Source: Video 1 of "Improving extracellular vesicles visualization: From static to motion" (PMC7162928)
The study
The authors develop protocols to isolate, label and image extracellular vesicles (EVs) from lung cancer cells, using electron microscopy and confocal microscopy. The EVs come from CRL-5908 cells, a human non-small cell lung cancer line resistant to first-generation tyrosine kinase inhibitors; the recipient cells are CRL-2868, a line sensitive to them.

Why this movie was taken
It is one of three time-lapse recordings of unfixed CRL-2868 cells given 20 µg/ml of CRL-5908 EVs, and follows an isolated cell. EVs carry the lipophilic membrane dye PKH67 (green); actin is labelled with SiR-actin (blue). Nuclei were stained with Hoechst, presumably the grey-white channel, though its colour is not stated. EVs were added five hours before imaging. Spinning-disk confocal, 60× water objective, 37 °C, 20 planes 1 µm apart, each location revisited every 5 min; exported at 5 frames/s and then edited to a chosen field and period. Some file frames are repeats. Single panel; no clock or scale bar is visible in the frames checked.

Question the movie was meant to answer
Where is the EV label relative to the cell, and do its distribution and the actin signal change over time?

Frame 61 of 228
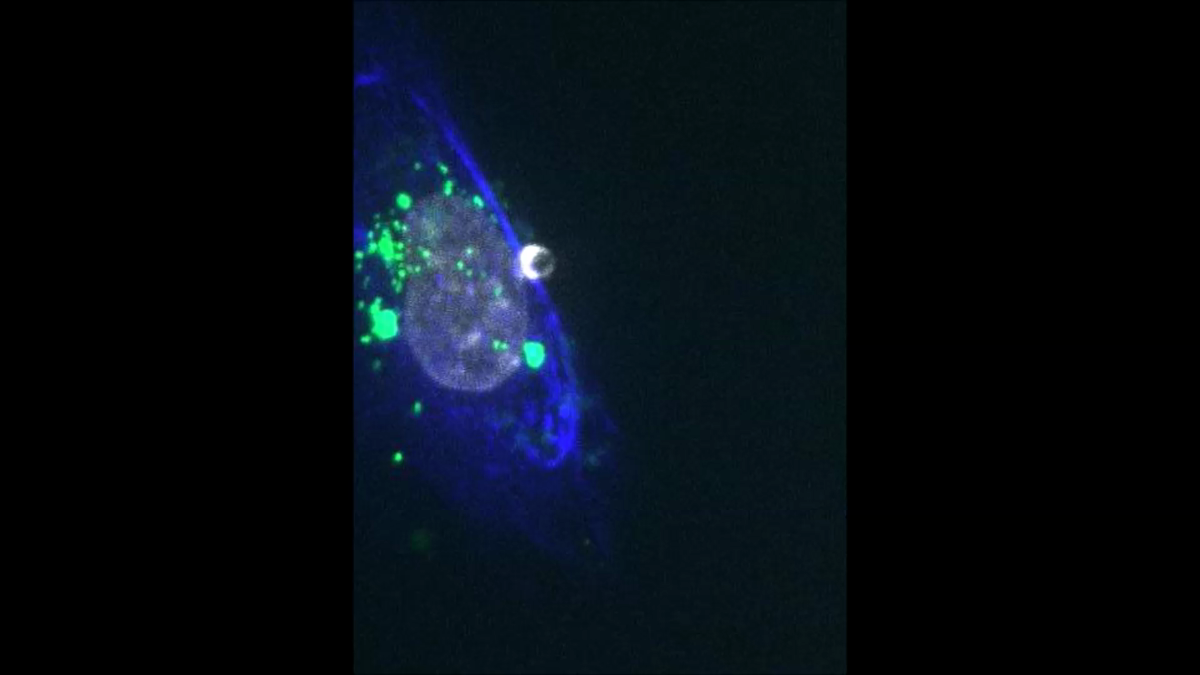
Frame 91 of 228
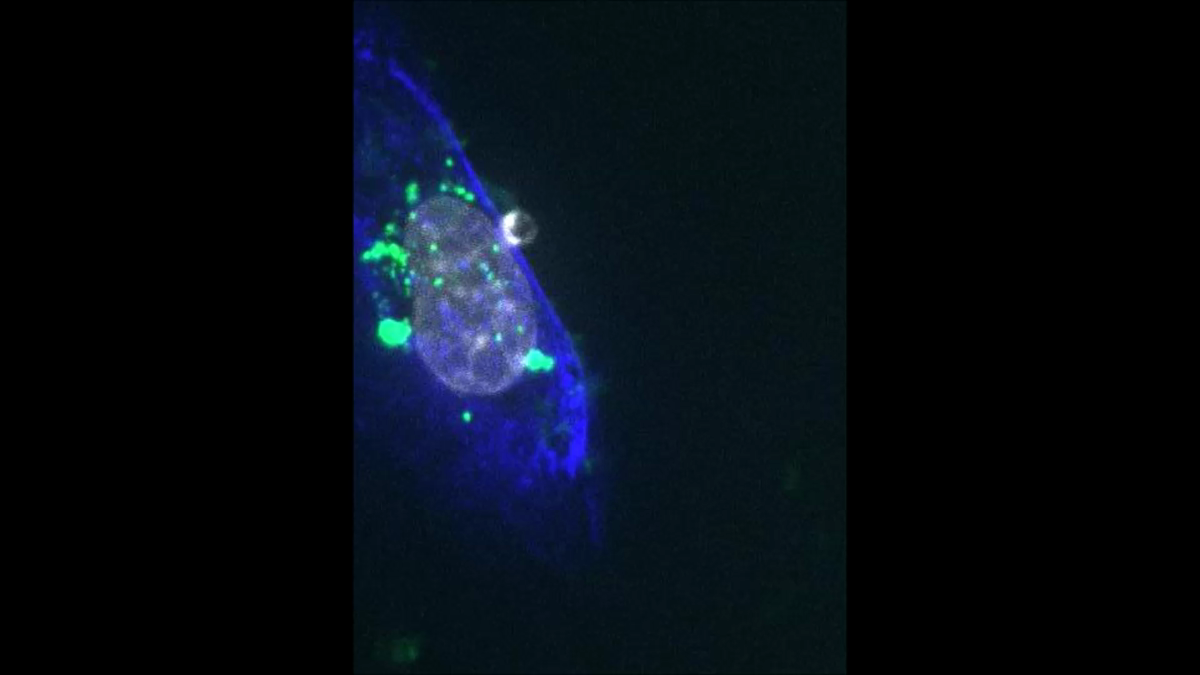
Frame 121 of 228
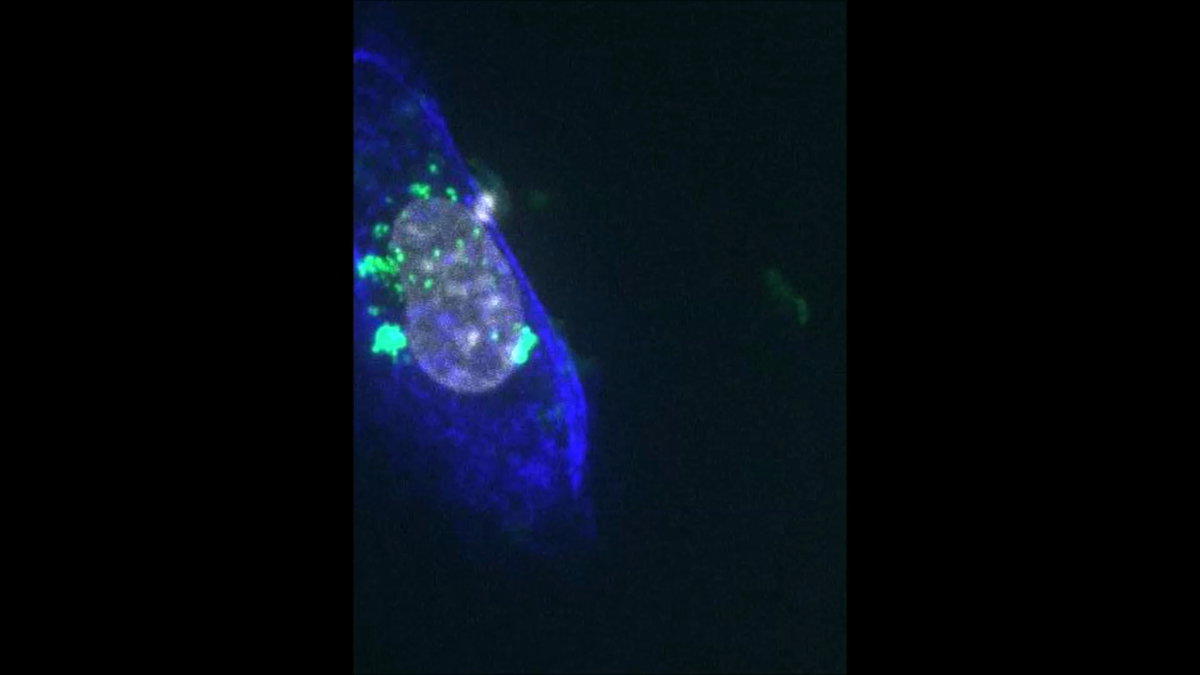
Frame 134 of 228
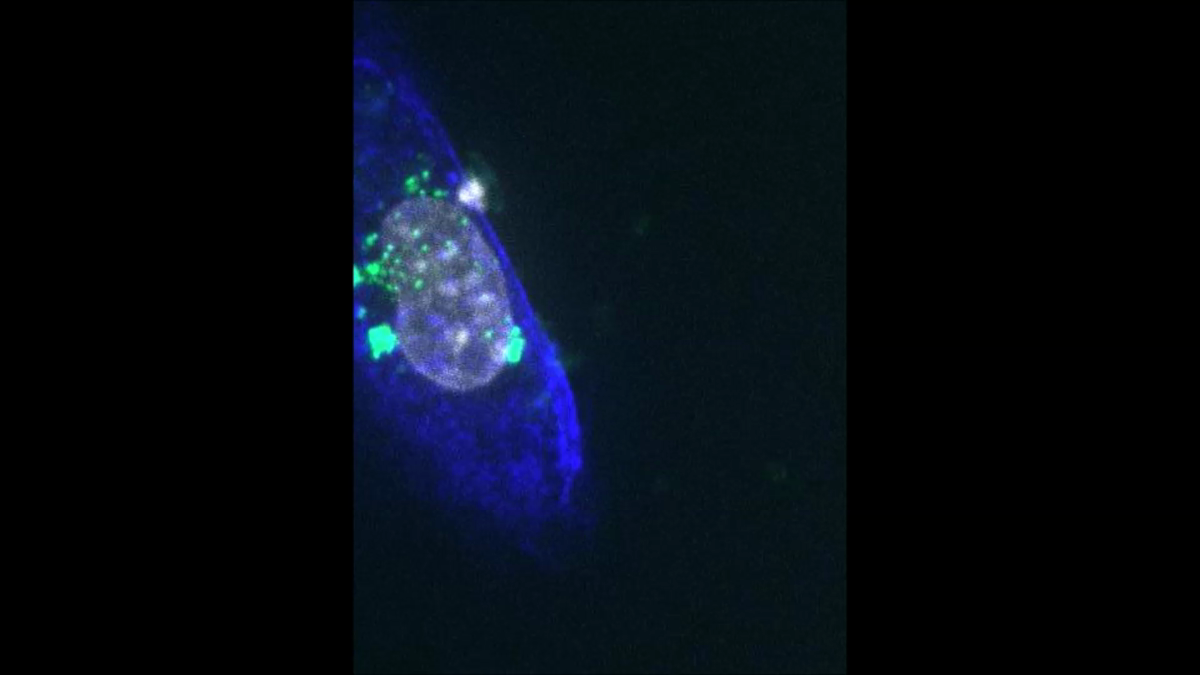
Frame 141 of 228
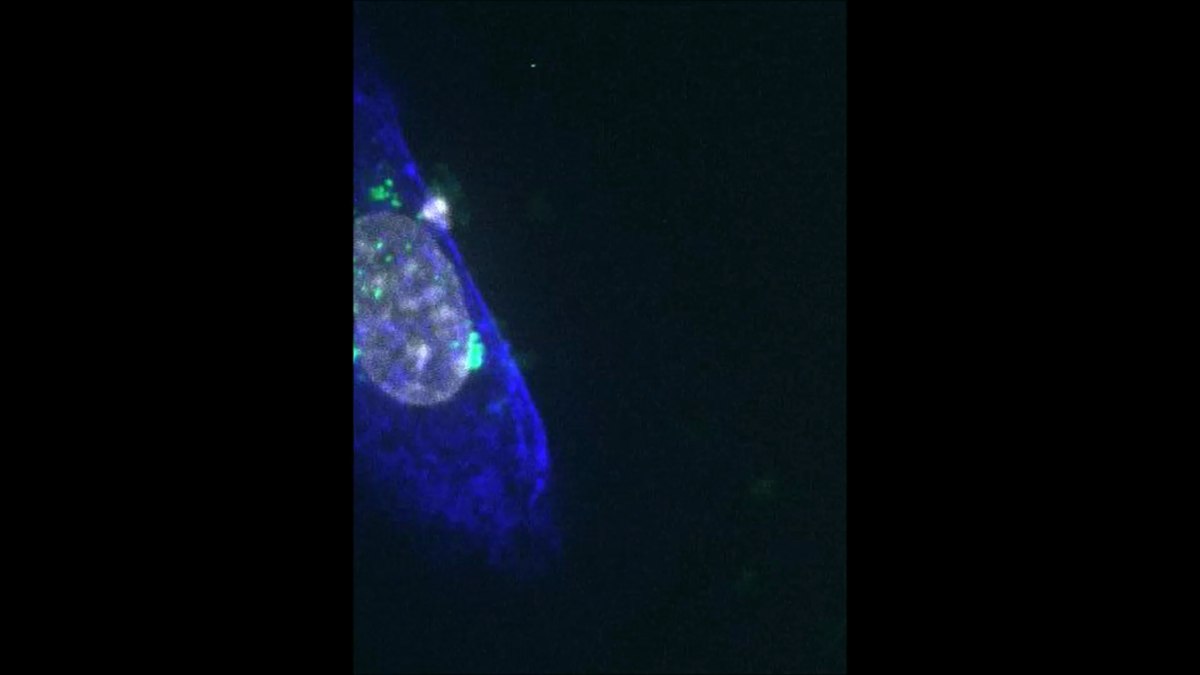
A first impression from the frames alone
A PKH67 punctum stays in register with a chromatin focus, then may join the perinuclear store. Seen: from about frame 64 to 128 a small punctum keeps nearly the same offset from the brightest chromatin focus, while other puncta over the nucleus rearrange. In frames 134-141 a spot appears farther from that focus and nearer the large store. It then persists as the store's nuclear-side spot, whose origin the earlier notes leave open. Established: late endosomes carrying EV cargo have been reported inside nuclear-envelope invaginations in other cells. Inference: the compartment may be held on the nuclear surface or in an invagination, then released and docked on the store. Identity across time points is not secure, and the projection could hide a punctum simply resting above or below the nucleus.

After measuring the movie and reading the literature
A vesicle-dye spot drifts across the nucleus
In one cancer cell, one small dye-labelled spot lying over the nucleus first stays near a bright DNA patch while the nucleus is almost still, then drifts slowly across it until it sits beside, but not visibly merged with, a larger dye store.

Three needed tests could not be run: the spot's height relative to the nuclear envelope, the identity of its compartment, and its motion relative to the dish. The movie is a projection without an envelope or endosome marker, and no fixed landmark was available. Everything here rests on one spot in one cell.

The first reader saw a small vesicle-dye spot keep station with a bright chromatin focus and later appear beside a dye store at the nuclear edge. They proposed a compartment held on or in the nuclear surface, then released and docked.

The spot is real and probably one object. After collapsing repeated frames and separating dye from Hoechst, it links through 24 consecutive images with a median step of 3 px. Identity is weaker before frame 63, when two spots touch, and late, close to the store.

The description needs two changes. The offset from the focus is steady only in frames 63-111 (nine images, about 18 px, SD 2.1), then grows smoothly to 44 px by frame 189, without a jump. No merger is visible: a dim spot is still resolved beside the store in the last image.

Holding to the nucleus was hardly tested, because the focus moved under 4 px net during those nine images. Afterwards the spot is not fixed to the nucleus: in frames 111-133 the focus moved 13.7 px left and the spot 5.1. The other 15 linked detections moved 8-15 px, so this spot lagged most (1 of 16), though by only about 2 px more than the next. Other measurements cut against a simple lag. The spot's steps correlate with the focus nearly as well as the store's do (0.61, 0.68), another spot strays more in 103-133, and in 153-184 the spot lags only 3 px while another leads by 12.

The best reading is an ordinary slow endosome or lysosome outside the nucleus. Passive lag and slow movement of its own cannot be told apart: the other spots do not slip together, which weakens passive lag. Early docking followed by release is not refuted, and some parallax is possible, although chromatin patches agreed within about 2 px for most of the drift.

The sequence repeats in neither other movie. Video 2 has one cyan edge spot that holds register over 23 images, which shows that real register is detectable. Video 3 shows no nuclei.

The source paper reports only perinuclear movement and aggregation. Slow endosomes over the nucleus, EV-loaded endosomes in invaginations and an immobile perinuclear cloud are known. What remains is a single-spot example, worth a low score.

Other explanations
1. Docked on the envelope or in an invagination until about frame 105, then released (about 10%). FOR: steady offset for 9 images, which is what docking predicts, and such compartments are known in other cells. AGAINST: the nucleus barely moved then, so register is weak evidence; other spots hold as well; no abrupt release. The measurement does not refute early docking; it shows only that the spot is not fixed to the nucleus after about 111.

2. Parallax from out-of-plane roll or deformation of the nucleus (about 10%). FOR: chromatin patches shift by up to -4 to -7 px late (163-184), and the fit is poor at some steps. AGAINST: for 81-147 the patches mostly agree within about 2 px while the spot drifts about 15 px from 103 to 147. A roll that leaves the projected chromatin in place is not excluded.

3. Different spots replacing one another: unlikely from frame 63 (continuous link), possible before it, and a late swap with a store fragment is not excluded.

4. Merger with the store: not seen; a spot remains resolved in the last image.

5. Repeated frames: excluded as the source of persistence, because repeats were collapsed and the spot recurs in 24 distinct images.

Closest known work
Nearest: PMC4579783 (opened passages). Endosomes with an internalised protein cargo over the nucleus are largely static, at least threefold slower than cytoplasmic ones, dock, meet, fuse and lose signal. Same: slow, dimming spots over the nucleus. Differs: other cargo, envelope location shown in 3D and by EM; here no z and no fusion. Left as new: only one EV-dye spot that drifts relative to a tracked chromatin focus.

PMC5362417 (opened passages): EV cargo in Rab7+ late endosomes in envelope invaginations, including live images. Same: EV cargo at the nucleus. Differs: marked envelope and Rab7; here neither.

PMC8363911 (opened passages): Rab7+ endosomes tracked in the nucleoplasmic reticulum. Same: moving compartments at the nucleus. Differs: optical sections with an ER/envelope marker.

PMC4930482 (opened passages): relatively immobile perinuclear cloud of endosomes held by ER-located RNF26. Same: low mobility near the nucleus. Differs: minutes-long movies, no test against nuclear motion.

PMC5699187 (abstract opening only): contaminants can confound lipophilic-dye uptake, so the EV identity of the spot is open.

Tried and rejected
Checks gave incomplete output and were replaced. Rotation fits before frame 81 (-0.63 to -0.27 rad) may be partly spurious, so co-rotation was not argued; offsets from the focus were used. Rejected: abrupt jump at 134-141; visible fusion; general rearrangement of all other spots. Withdrawn from my first draft: that the spot is the least nucleus-coupled one overall (true only for horizontal motion in 111-133), and that the register test refutes a tether (it was hardly tested). A passive slip of all overlying spots was tested and came out against: 15 of 15 others follow better in 111-133. Video 2 was too crowded over the nucleus for safe linking, apart from one edge spot. Literature search for the nucleus moving past perinuclear organelles found no direct match.

